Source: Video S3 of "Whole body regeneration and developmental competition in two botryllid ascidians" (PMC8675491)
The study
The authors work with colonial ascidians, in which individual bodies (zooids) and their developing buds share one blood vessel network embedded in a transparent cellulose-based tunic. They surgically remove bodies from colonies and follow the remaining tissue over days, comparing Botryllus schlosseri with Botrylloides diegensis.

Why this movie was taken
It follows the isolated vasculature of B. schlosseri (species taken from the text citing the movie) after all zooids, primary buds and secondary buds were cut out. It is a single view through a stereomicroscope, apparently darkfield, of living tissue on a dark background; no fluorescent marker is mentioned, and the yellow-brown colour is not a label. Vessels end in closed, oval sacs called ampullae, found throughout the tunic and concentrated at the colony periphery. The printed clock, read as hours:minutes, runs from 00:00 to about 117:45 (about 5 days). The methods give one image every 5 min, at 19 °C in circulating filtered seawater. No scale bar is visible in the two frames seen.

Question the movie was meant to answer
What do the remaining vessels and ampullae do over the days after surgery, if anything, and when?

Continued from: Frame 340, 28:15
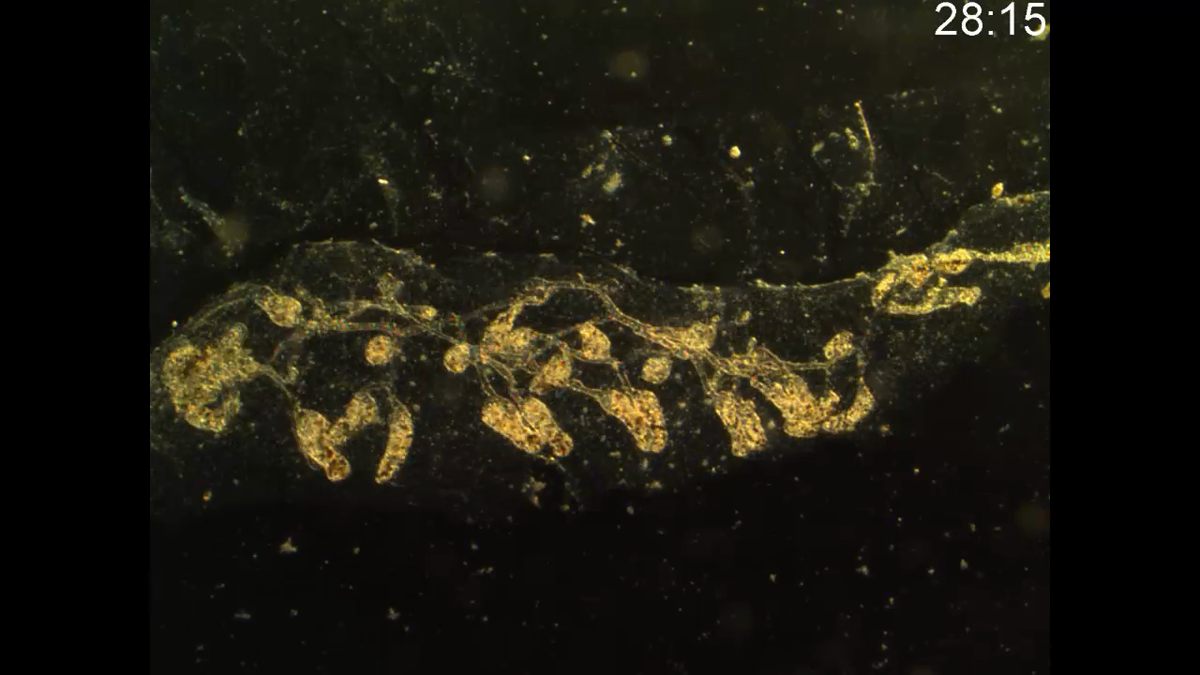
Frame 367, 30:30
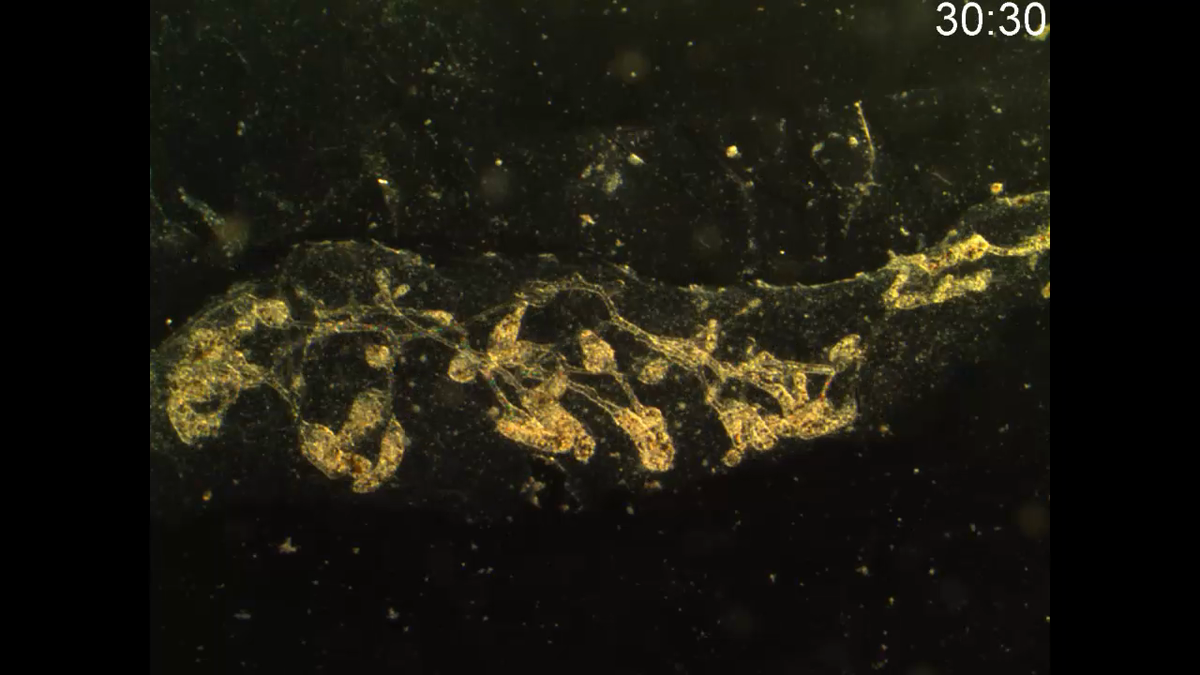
The vessels are reshaping their storage sacs rather than steadily filling them. The swelling on the main vessel that I described as condensing into a sac now shrinks to a slim upright finger, so that rounding was temporary. Another inner sac along the arch stretches into a spindle. Probably the walls are squeezing and relaxing in turn, shifting hemocytes locally, though a sac turning on its stalk could also look narrower.

Marginal ampullae edge outward while regrouping. Opposite the tapered flank, a lone ampulla swings in until its tip meets the neighbouring pair by about 29:45, forming a U. In the center, an inner ampulla moves outward onto the broad marginal mass, its stalk still distinct. Toward the flank, ampullae crowd into a band along the margin. Contact remains likelier than fusion.

At the cut edge, the sac slides and lengthens between the outer arm and the looped ampulla, giving a continuous outline. This favors reconnection, but blood passage is still unseen. No bud is recognizable.

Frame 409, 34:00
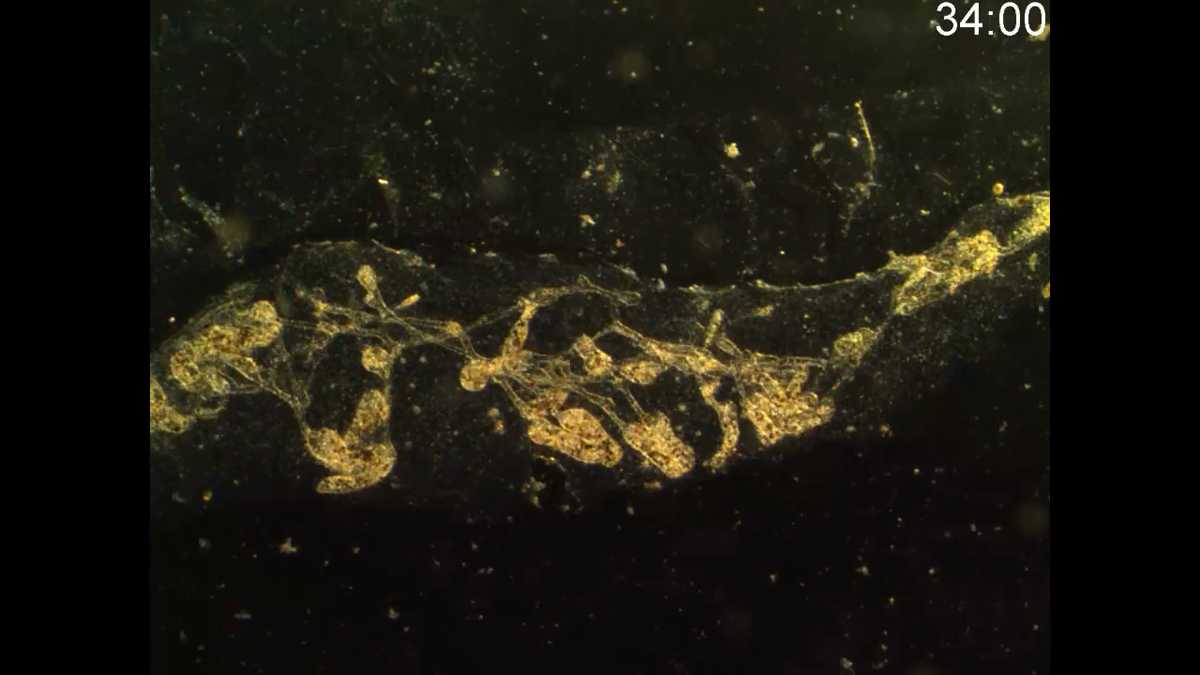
The vessels are now sprouting as well as changing shape. At the crest of the arched main vessel, a pale, rounded blind end buds out by about 31:30 and creeps along the cut edge toward the tapered flank. The limb that descended from the crest thins to a faint strand but stays visible, ending in a pointed bend linked to an inner sac. The epithelium is probably extending a new branch while the old limb narrows and empties; the branch shows clear walls but little granular content, so few hemocytes have entered it.

Toward the flank, a small ampulla leans outward along the thin strand that already tied it to the vessel piece at the cut edge, now a compact granular mass. The strand is probably a drawn-out stalk, though an open lumen is unproven. The marginal band there splits, freeing one slim ampulla while the others pack together, again favouring contact over fusion. Opposite the flank, the U closes into a compact mass and a small inner ampulla extends toward the cut edge. No bud is recognizable.

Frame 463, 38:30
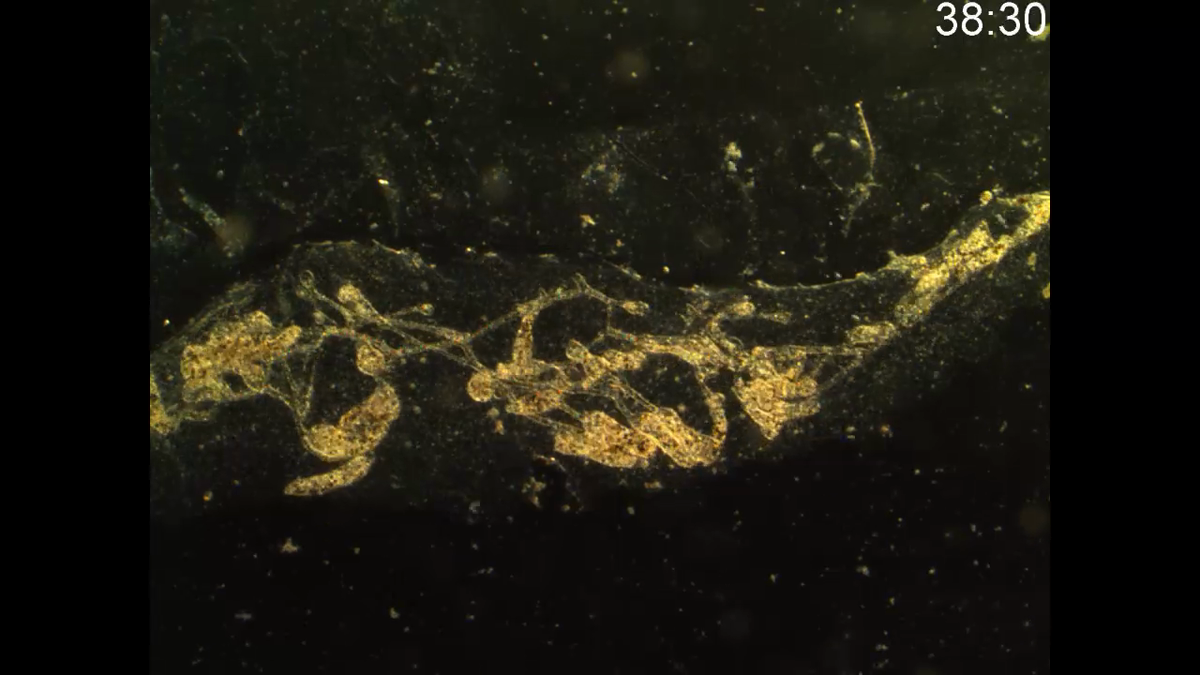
The vessels fill and extend small blind ends on the cut side while marginal ampullae regroup. The main vessel's new branch, pale at first, gains a granular, knobbed tip late in the interval, after about 37:00, and toward the tapered flank a short inner ampulla swings over and rounds at its end. Such knobs probably form where hemocytes collect in a blind lumen; the late filling suggests that the branch is open to the main vessel. None shows bud organization. The thin strand from the branch to the pointed bend fades and reappears but persists, so the two remain tethered.

The broad central mass slides against its neighbour, and the slim ampulla curls in to meet it by about 35:30, enclosing a ring of tunic. Meanwhile inner sacs merge visually into a thick granular band. Opposite the flank, one ampulla peels outward as a finger, so crowding stays reversible. Toward the flank, packed ampullae fan out, and the bridge to the cut-edge vessel piece persists.

In the emptied area, the conspicuous leftover clump starts to come apart from about 37:00, still far from any vessel, so it is not becoming a bud there.

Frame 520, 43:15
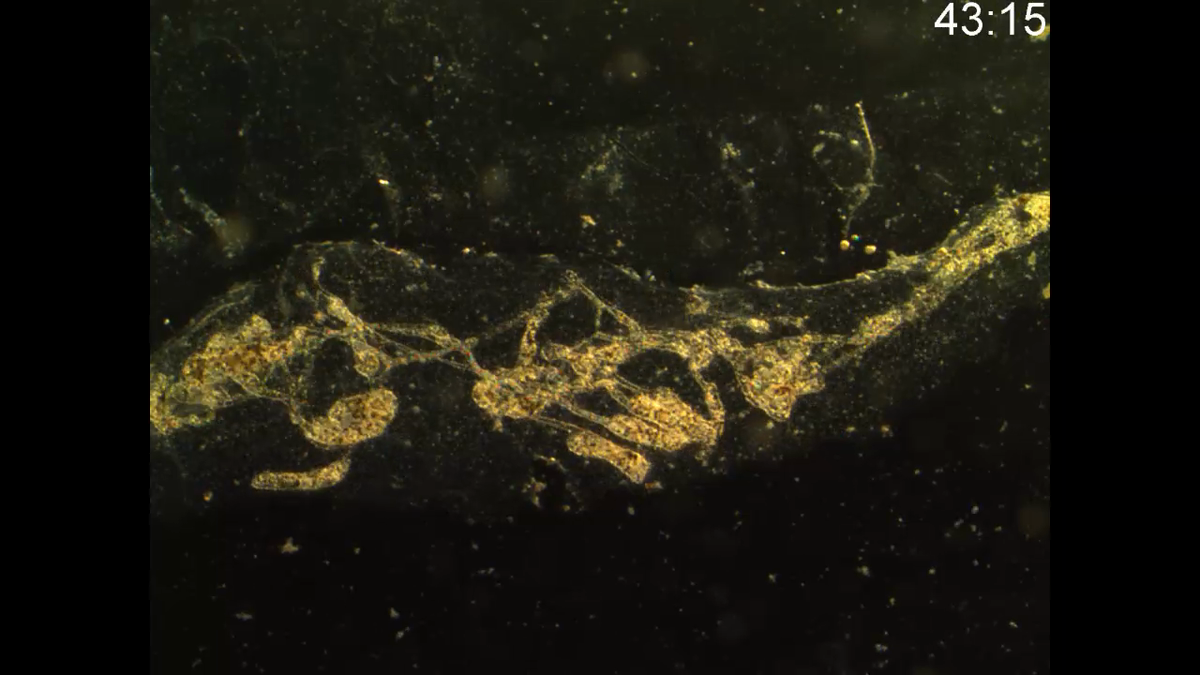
The vessels now rewire, with one ampulla stretching away from its neighbour while a free vessel end finds a new contact. Opposite the tapered flank, the outward finger pulls clear of its larger neighbour by about 40:45 and keeps moving along and toward the tunic margin, still packed. Its inner end tapers into a faint, pale thread pointing back at the neighbour, so it is probably drawn out on a thin neck rather than detached. Active crawling of the tip would explain this; with a neck present, blood pressure could still contribute.

In the central mass, one ampulla slides free by about 41:45 on a long, thin stalk, confirming that contact there was not fusion.

On the cut side, the main vessel's new branch swings down, its tip paling from about 41:00, and meets the granular band by about 43:15 while the older strand still stands beside it. The knob's hemocytes probably moved back before contact; anastomosis would fit, but an open lumen is unproven. Nearby inner sacs crowd into one cluster, and toward the flank the fanned ampullae repack into a compact mass. The leftover clump in the emptied area has scattered by about 41:15. No bud is recognizable.

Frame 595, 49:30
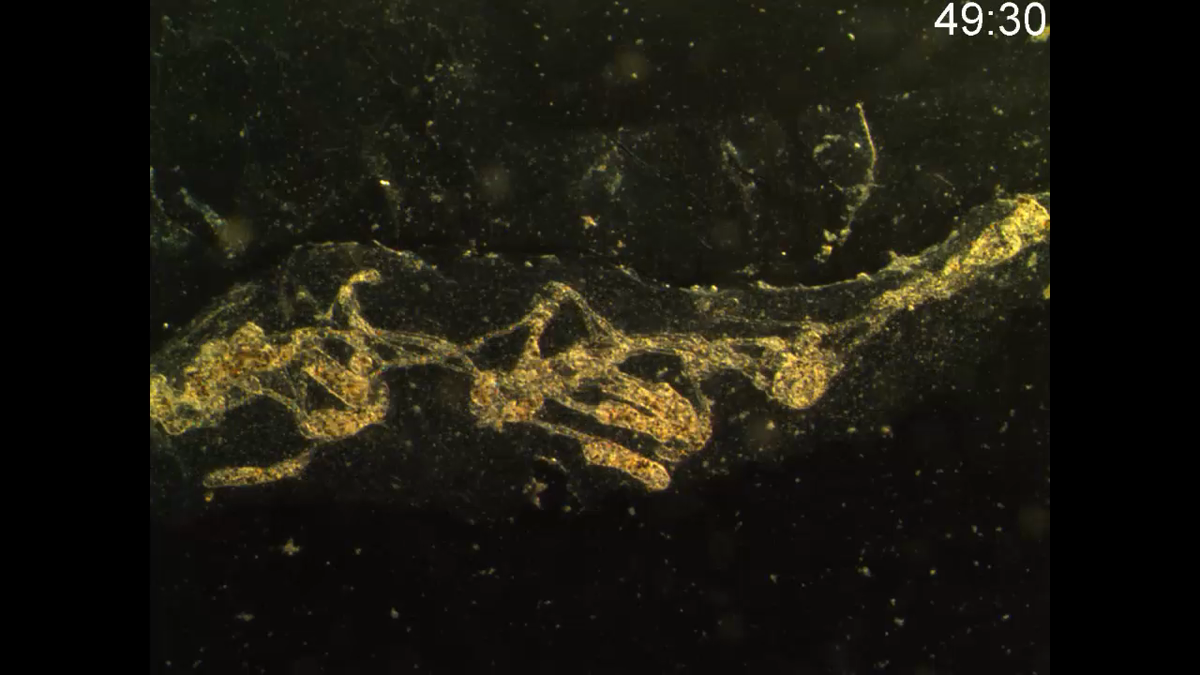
The vessels are still packing hemocytes into sacs and putting out new blind ends, so two days without zooids has not stopped remodelling. Toward the tapered flank, the angular ampullar mass rounds into a dense sac while the tubes leading farther along the flank stay thin and pale. Its epithelium is probably contracting around stored blood, though ampullae overlapping end-on could look similar; no inner vesicle or bud layering is visible.

In the central mass, the curled slim ampulla thickens at its outer end from about 46:15 and presses against its neighbours, while its stalk pales, fitting local blood transfer. The main vessel's pointed bend becomes broader and more granular late in the interval.

Opposite the flank, an inner sac meets the large marginal ampulla by about 45:15, and a nearby branch grows toward the cut edge, then hooks over. The outward finger slides along the margin and slims, its inner end drawn into a pale neck that points to its neighbour, so it looks stretched from the network rather than cut off.

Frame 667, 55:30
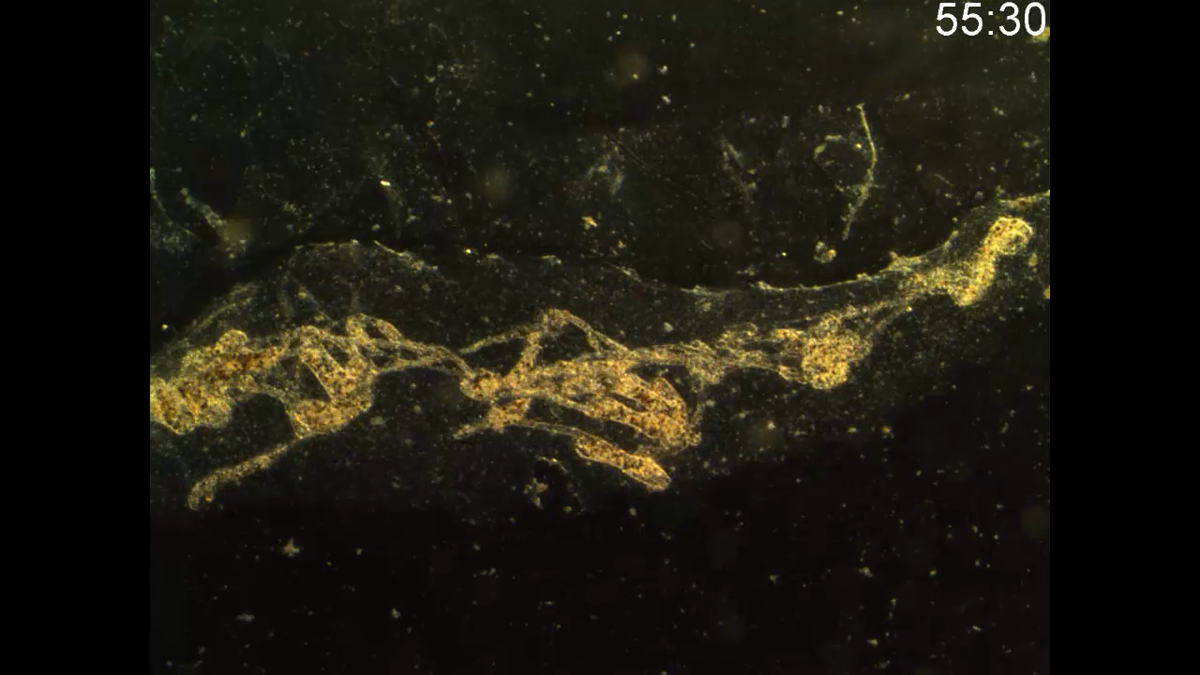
The vessels are drawing back from the cut side and redistributing their contents, while one marginal ampulla keeps extending. The main vessel's pointed bend sinks toward the ampullae and its recently broadened arm slims. Opposite the flank, the hooked branch lowers gradually, then folds into a loop after about 53:30. Contraction of the epithelium would explain both, so these blind ends look more like temporary probing than lasting sprouts.

In the center, the plump inner sac shrinks to narrow, knotted tubes from about 51:30, exposing a pointed end. Its hemocytes were probably squeezed onward, though its ampullae sliding apart could contribute. Toward the tapered flank, the rounded sac shifts inward, and farther out the dense band contracts into a bent club, leaving a faint strand behind.

The outlying finger swings outward and lengthens, its neck now filling out until it joins its neighbour without a gap, which confirms that it stayed attached. Walls stay distinct; no bud is recognizable.

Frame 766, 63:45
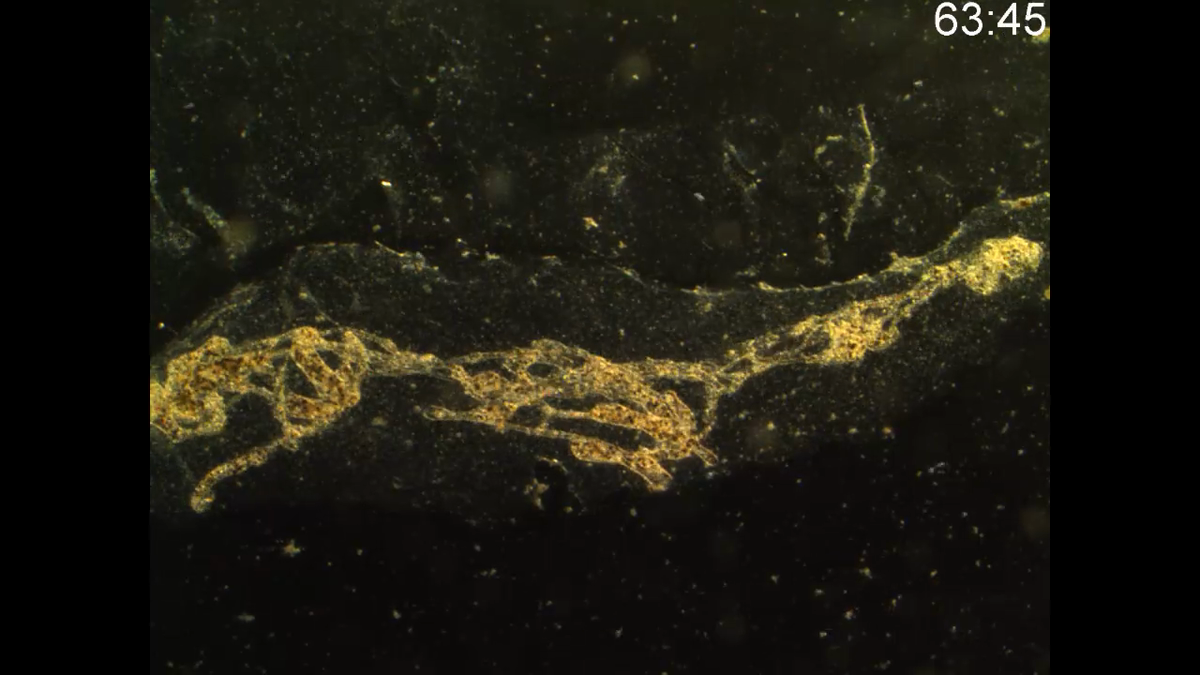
The vessels are pulling taut along the network's length, and several sacs are giving way to narrow tubes. Toward the tapered flank, the rounded sac moves steadily toward the cut edge and flattens into a spindle, while its tubes line up into a straight, oblique cord. Farther out, the bent club contracts into a compact clump, mainly after about 61:00. Contracting epithelium at that end is probably pulling on the tubes between. The main vessel's pointed bend keeps sinking until its open triangle nearly closes.

Extension continues locally. In the center, the exposed pointed end becomes a slender tube with a rounded blind tip growing away from the flank, so my "temporary probing" does not fit every free end. A second, pale blind tip emerges from the outer end of the central ampullae by about 59:45 and points the other way, toward the flank. Beside it, a strand between the marginal ampullae and the flank vessels stands out; it is probably the pale stalk of the curled ampulla, exposed as its neighbours slim.

Central ampullae and the outlying finger look slimmer, so stored blood may be dwindling or moving elsewhere. Walls persist; no bud is recognizable.

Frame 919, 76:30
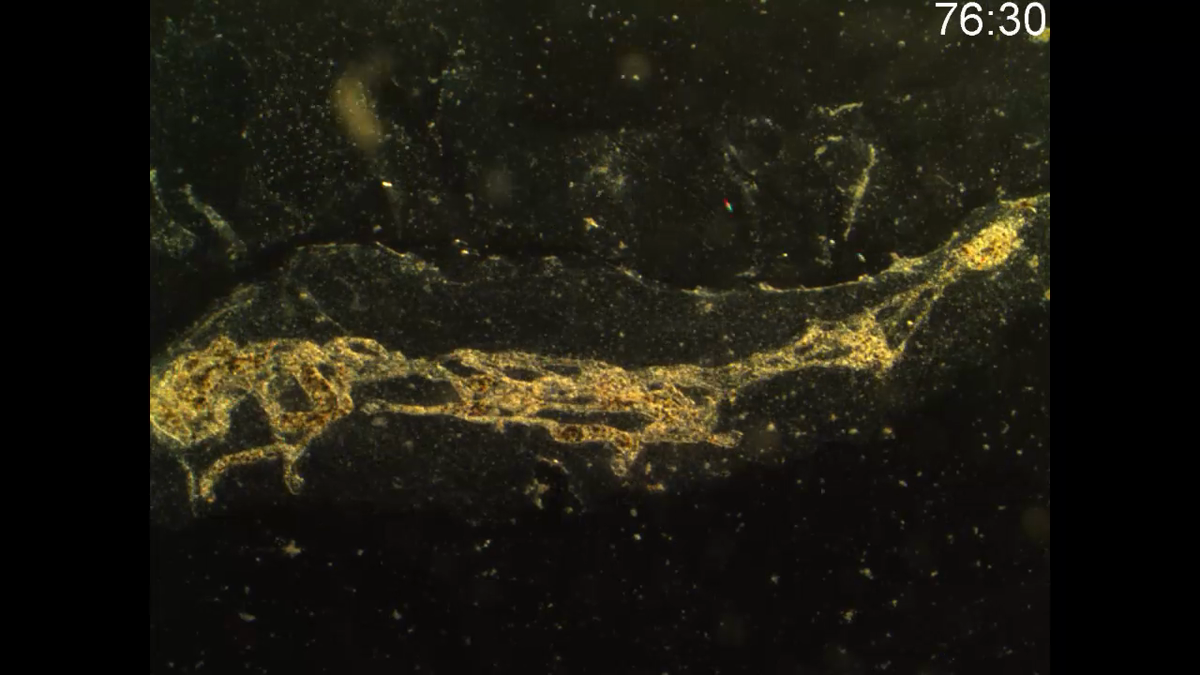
The vessels are now a strung-out chain of contracting nodes joined by taut tubes, still sprouting locally on day four. Toward the tapered flank, the compact clump stays large until about 68:00, then shrinks to a small oval and edges toward the cut edge, exposing two or three thin, straight tubes behind it. The spindle-like sac they join becomes angular, with a corner projecting toward the tunic margin. Epithelial contraction at the clump probably stretches these links, while hemocytes pack tighter or leave through them.

In the center, marginal ampullae withdraw and line up as parallel strands, yet two slender blind-ended tubes keep growing from them, one away from the flank and one toward it. Growth in opposite directions from a shrinking mass favours active epithelial extension over passive recoil or pull from one side. Opposite the flank, the network becomes dense and crowded, and a short blind tip sprouts beside the base of the outlying finger by about 70:15–72:15, as the finger itself shortens slightly. Blood may be shifting there, so slimming elsewhere need not mean loss. No bud is recognizable.

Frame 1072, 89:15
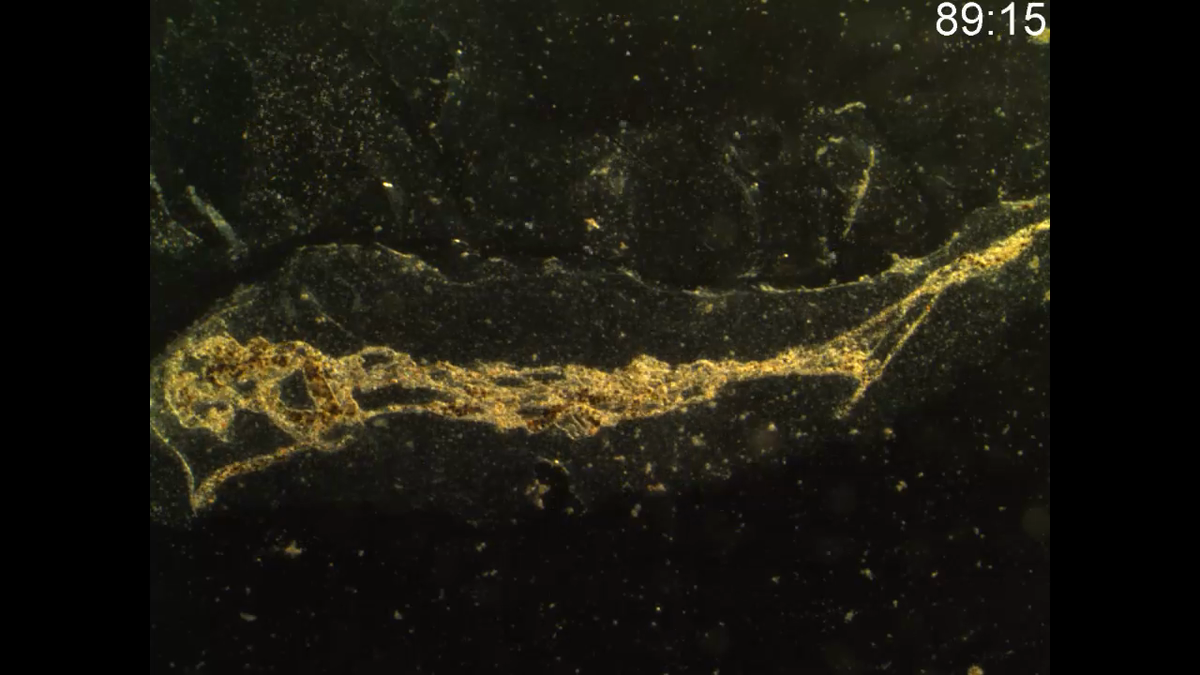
The vessel network is condensing into one continuous cord while a few ends still extend, and its projected area, fairly steady until now, begins to fall. In the center, the parallel marginal strands pack together, gaps between them narrow, and blunt tips draw in; one leaves only a pale, nearly empty loop. The epithelium is probably contracting as tubes shorten, concentrating hemocytes and dark granular material along the cord.

Of the two slender blind tubes, the one growing away from the flank reaches the crowded network by about 78:00 and stays in contact, so its growth may have ended in anastomosis, though an open lumen is unproven. The other, toward the flank, is drawn back into the cord by about 82:45.

Toward the tapered flank, the oval clump stretches into a strand by about 80:45, ending its tight packing; its contents probably moved along the tubes. The angular node slims, and from about 85:00 its corner extends as a spike toward the tunic margin. Opposite the flank, the dense mass pulls inward and loosens, and the short tip sprouted earlier withdraws late. The outlying finger's tip touches a thin line that does not move with it, probably a tunic edge or crease rather than a vessel. No bud is recognizable.

